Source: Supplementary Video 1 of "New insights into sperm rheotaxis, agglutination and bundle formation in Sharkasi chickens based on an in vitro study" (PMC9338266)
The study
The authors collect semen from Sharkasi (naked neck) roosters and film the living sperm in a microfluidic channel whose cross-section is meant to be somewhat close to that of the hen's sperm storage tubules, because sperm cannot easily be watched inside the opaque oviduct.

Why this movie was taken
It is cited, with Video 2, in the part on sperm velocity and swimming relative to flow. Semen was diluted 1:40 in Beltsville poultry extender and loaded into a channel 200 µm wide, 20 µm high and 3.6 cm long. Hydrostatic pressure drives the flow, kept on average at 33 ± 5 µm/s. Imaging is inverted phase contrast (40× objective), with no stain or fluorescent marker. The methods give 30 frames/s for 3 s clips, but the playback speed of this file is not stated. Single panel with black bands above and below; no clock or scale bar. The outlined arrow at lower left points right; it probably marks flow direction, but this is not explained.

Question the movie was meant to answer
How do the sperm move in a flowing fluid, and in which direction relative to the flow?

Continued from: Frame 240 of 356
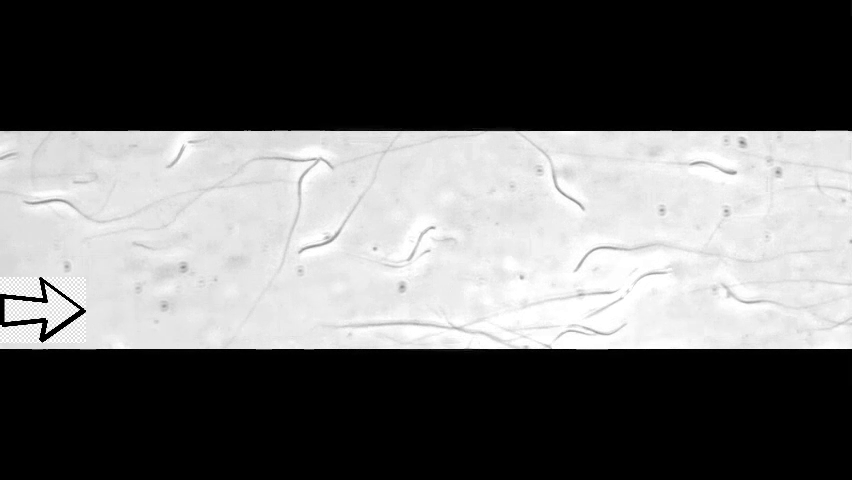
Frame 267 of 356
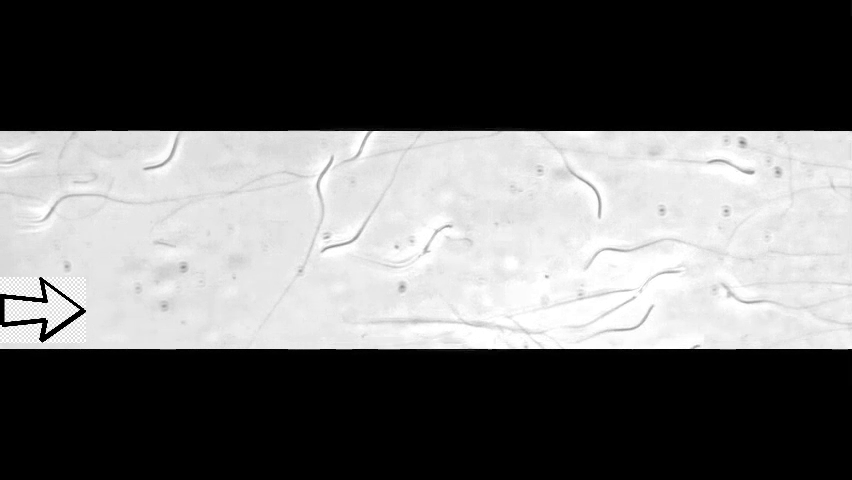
Two upstream-facing sperm now make clear headway against the current. The upper-edge sperm's front leaves the view and returns to a similar steep posture after about 23 frames, with its tip upstream by roughly the distance the S-shaped pair was carried down. The upper-left cell matches it: bends that recur about 18 frames apart place its head upstream by at least the drift distance. Because postures match, head swing alone is an unlikely cause; both probably swim at about twice the local flow speed or slightly more, though much of the upper-edge flagellum is hidden.

The mid-channel cell fares less well, repeating its arched posture a third to a half of a drift distance downstream. This supports slow loss: its beating opposes the flow without fully cancelling it.

The downstream-facing sperm still passes the S-shaped cell, its arched front regaining a similar curve after nearly three times the drift, then whips out of view. The cell keeps its shape as it is crossed, again suggesting no lasting attachment. The front that pulled clear of the lower crowd keeps bending but gains only modestly on the drifters, so its earlier fast run was brief or partly head swing.

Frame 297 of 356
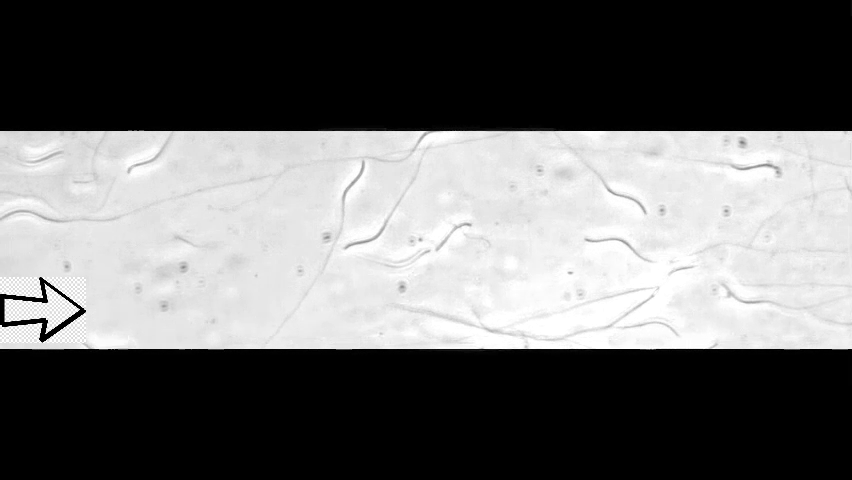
Beating carries some cells against this flow, holds one nearly in place and adds to the drift of another. The upper-left upstream-facing sperm makes its cleanest headway so far: its front drops into the same low bend twice, about 15 frames apart, and ends upstream by about as much as the S-shaped pair drift down. It then reaches the upstream edge of the view. Its swimming speed is probably near twice what holding station needs, for now. The upper-edge sperm regains a similar hooked posture upstream by two-thirds to three-quarters of the drift distance, so its gain continues. The mid-channel cell repeats its postures almost in place, so any loss is very slow.

The downstream-facing sperm clears the S-shaped cell, its arched front returning about three times the drift further along the upper edge. The beating front from the lower crowd, compared at matching postures, gains about as much as drift, so facing downstream again does not guarantee speed. Another beating sperm swings its front in at the lower edge from about frame 279, apparently facing upstream. A small tracer passes a stuck particle, confirming steady flow.

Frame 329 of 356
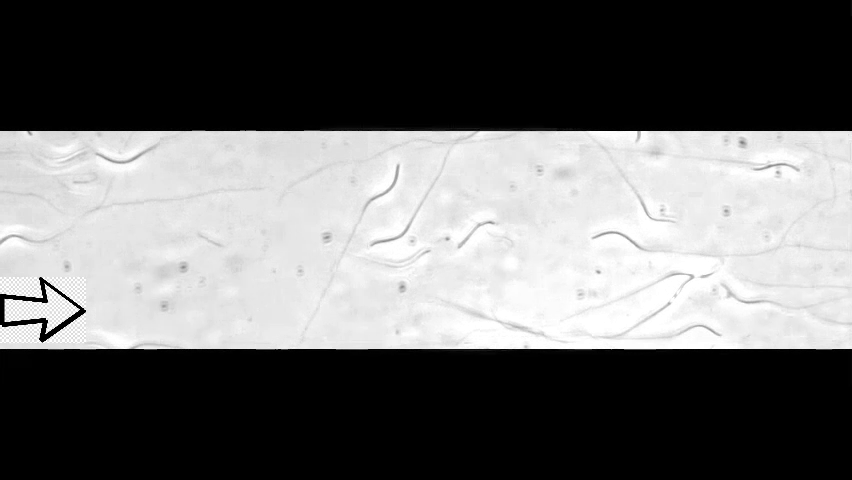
Upstream-facing sperm now differ clearly in how well they beat the current. The upper-edge cell swings its hooked front through several bends and regains that posture after about 27 frames, with its tip upstream by slightly more than the distance the S-shaped pair, bent cell and small tracer drifted down. This is a larger gain than before, so its swimming speed is probably about twice the local flow.

The mid-channel upstream-facing sperm also repeats its posture, but about a third of a drift distance downstream. It is therefore losing ground slowly yet measurably, more than the near-balance in my last note. The beating sperm at the lower edge keeps swinging its front in and out of view.

Among the downstream-facing cells, the sperm trailing from the upper edge still only about matches drift, while the beating front from the lower crowd now gains roughly one and a half times drift. Beside it, two straighter flagella drift together and meet at a corner. One traces back to the lead sperm that stopped beating around frame 206, the other to a neighbour that drifted throughout; a separate front lies beyond the corner for each, so these are two cells touching or crossing. The former swimmer's flagellum now bows slowly, perhaps a weak revival or passive bending.

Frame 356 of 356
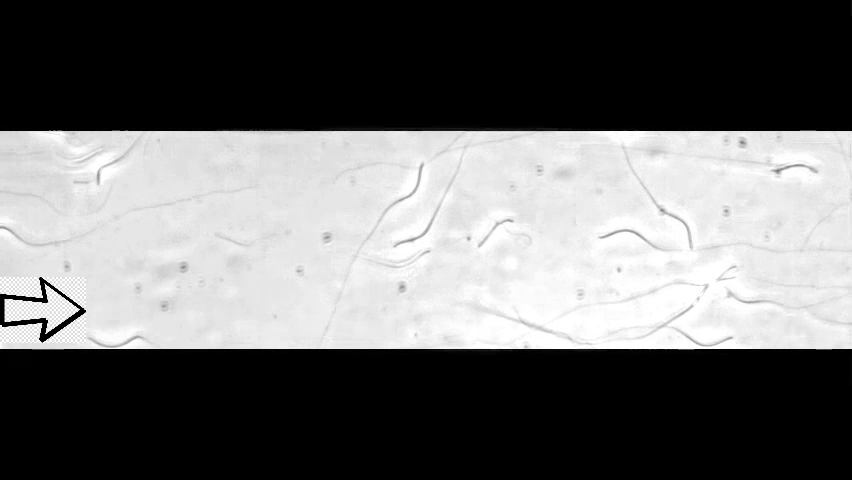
Opposing swimmers can share this current without blocking each other. The sperm trailing from the upper edge swings its front across the flagellum of the mid-channel upstream-facing cell, and both keep beating; it advances only slightly more than drift. The mid-channel cell repeats its arch no more than about a quarter of a drift distance downstream, so its loss is very slow. The upper-edge upstream-facing sperm leaves the view and whips back into a steep hook, upstream of the same hook about 26 frames earlier by roughly half to two-thirds of the drift, so it still gains, though more slowly.

The lower-crowd front now appears to gain less than drift, so its earlier advantage was not sustained. Beside it, the two flagella still meet at a corner while one straightens and bends again, and at the end their two fronts splay apart beyond it, favouring two cells in contact or crossing over one folded cell.

To the end, this current imposes no common heading: beating lets some sperm gain ground, hold or lose slowly, while shape-preserving cells drift. If similar in the hen, vigorous upstream beating could help sperm stay in storage tubules, as one model for the fowl proposes; in quail, stored sperm are instead reported to become quiescent (PMC4664960).

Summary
In these rooster sperm, dynein-driven flagellar beating competes with flow, and each cell's travel depends on its swimming speed and heading. The file's real timing is uncertain, so times are frame numbers.

Throughout, the S-shaped pair and bent cell drifted along the arrow at a nearly steady rate, probably weak or dead, while a few cells stayed fixed, probably adhered. The bent cell and lower S-shaped cell kept their shape; the upper one slowly recurved and turned. From about frame 105, a downstream-facing sperm entered and swam with the current at about three times the drift until it left the view after frame 300. It met the upper-left upstream-facing sperm between frames 137 and 149, slid past, and separated by 204.

That upstream-facing cell gained on the flow in most intervals, held station around frames 97–133 and 204–221, and reached the upstream edge by about frame 297, having advanced a little over half as far as the drifters lost. The upper-edge sperm gained from about frame 195 to 356. The mid-channel sperm beat continuously yet slowly lost ground, by roughly a quarter of the drift. Other downstream-facing cells beat but barely outran drift. Beating was not always continuous: one sperm drifted without beating until about frame 30, and another stopped at about frame 206.

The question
The movie answers this partly. Sperm move in both directions. Some swim against the flow (upper-left cell, frames 1–297; upper-edge cell, 195–356), one nearly holds station (1–356), and one swims clearly with it (105–308). Others are simply carried. Passive cells and tracers moving with the arrow support reading it as flow.

The movie shows that upstream swimming is possible, but not that flow steers sperm upstream: I saw no turn from downstream to upstream heading, and headings stayed mixed. The clearest turning was in the passive upper S-shaped cell, whose flagellum rotated from about 45° to 80° across the flow (frames 97–277) and then partly back. Few cells, hidden flagella, unknown depth and no no-flow control prevent an estimate of preference. Without scale or confirmed timing, absolute speeds are also unavailable.

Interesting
1. *Beating switches on and off.* The sperm trailing from the upper edge held one curve at drift speed (frames 3–29), then beat; the lead sperm near the lower edge froze its bend at about frame 206 and drifted. A still cell in this flow is therefore not necessarily dead. The switching is clear; its cause is not. Stored quail sperm are quiesced by lactic acid acting on dynein (PMC4664960), but nothing here tests that. Test: longer recordings with calcium, pH or viability dyes.

2. *Heading, more than speed, separates the strong swimmers.* Relative to the fluid, the downstream swimmer moved at about two drift units, and the upper-left and upper-edge cells at about one and a half to two; only the mid-channel cell was slower, at about three-quarters. Near this threshold, modest differences would decide which sperm stay in a tubule. I am moderately confident, since depth changes local flow. Test: raise flow stepwise while measuring each cell's depth and beat.

3. *Opposing sperm pass without lasting entanglement (137–204).* This could let residents and newcomers share a narrow tubule. Passing is clear; contact or hydrodynamic help is uncertain. Test: three-dimensional high-speed imaging of many encounters, comparing speed before, during and after passing.

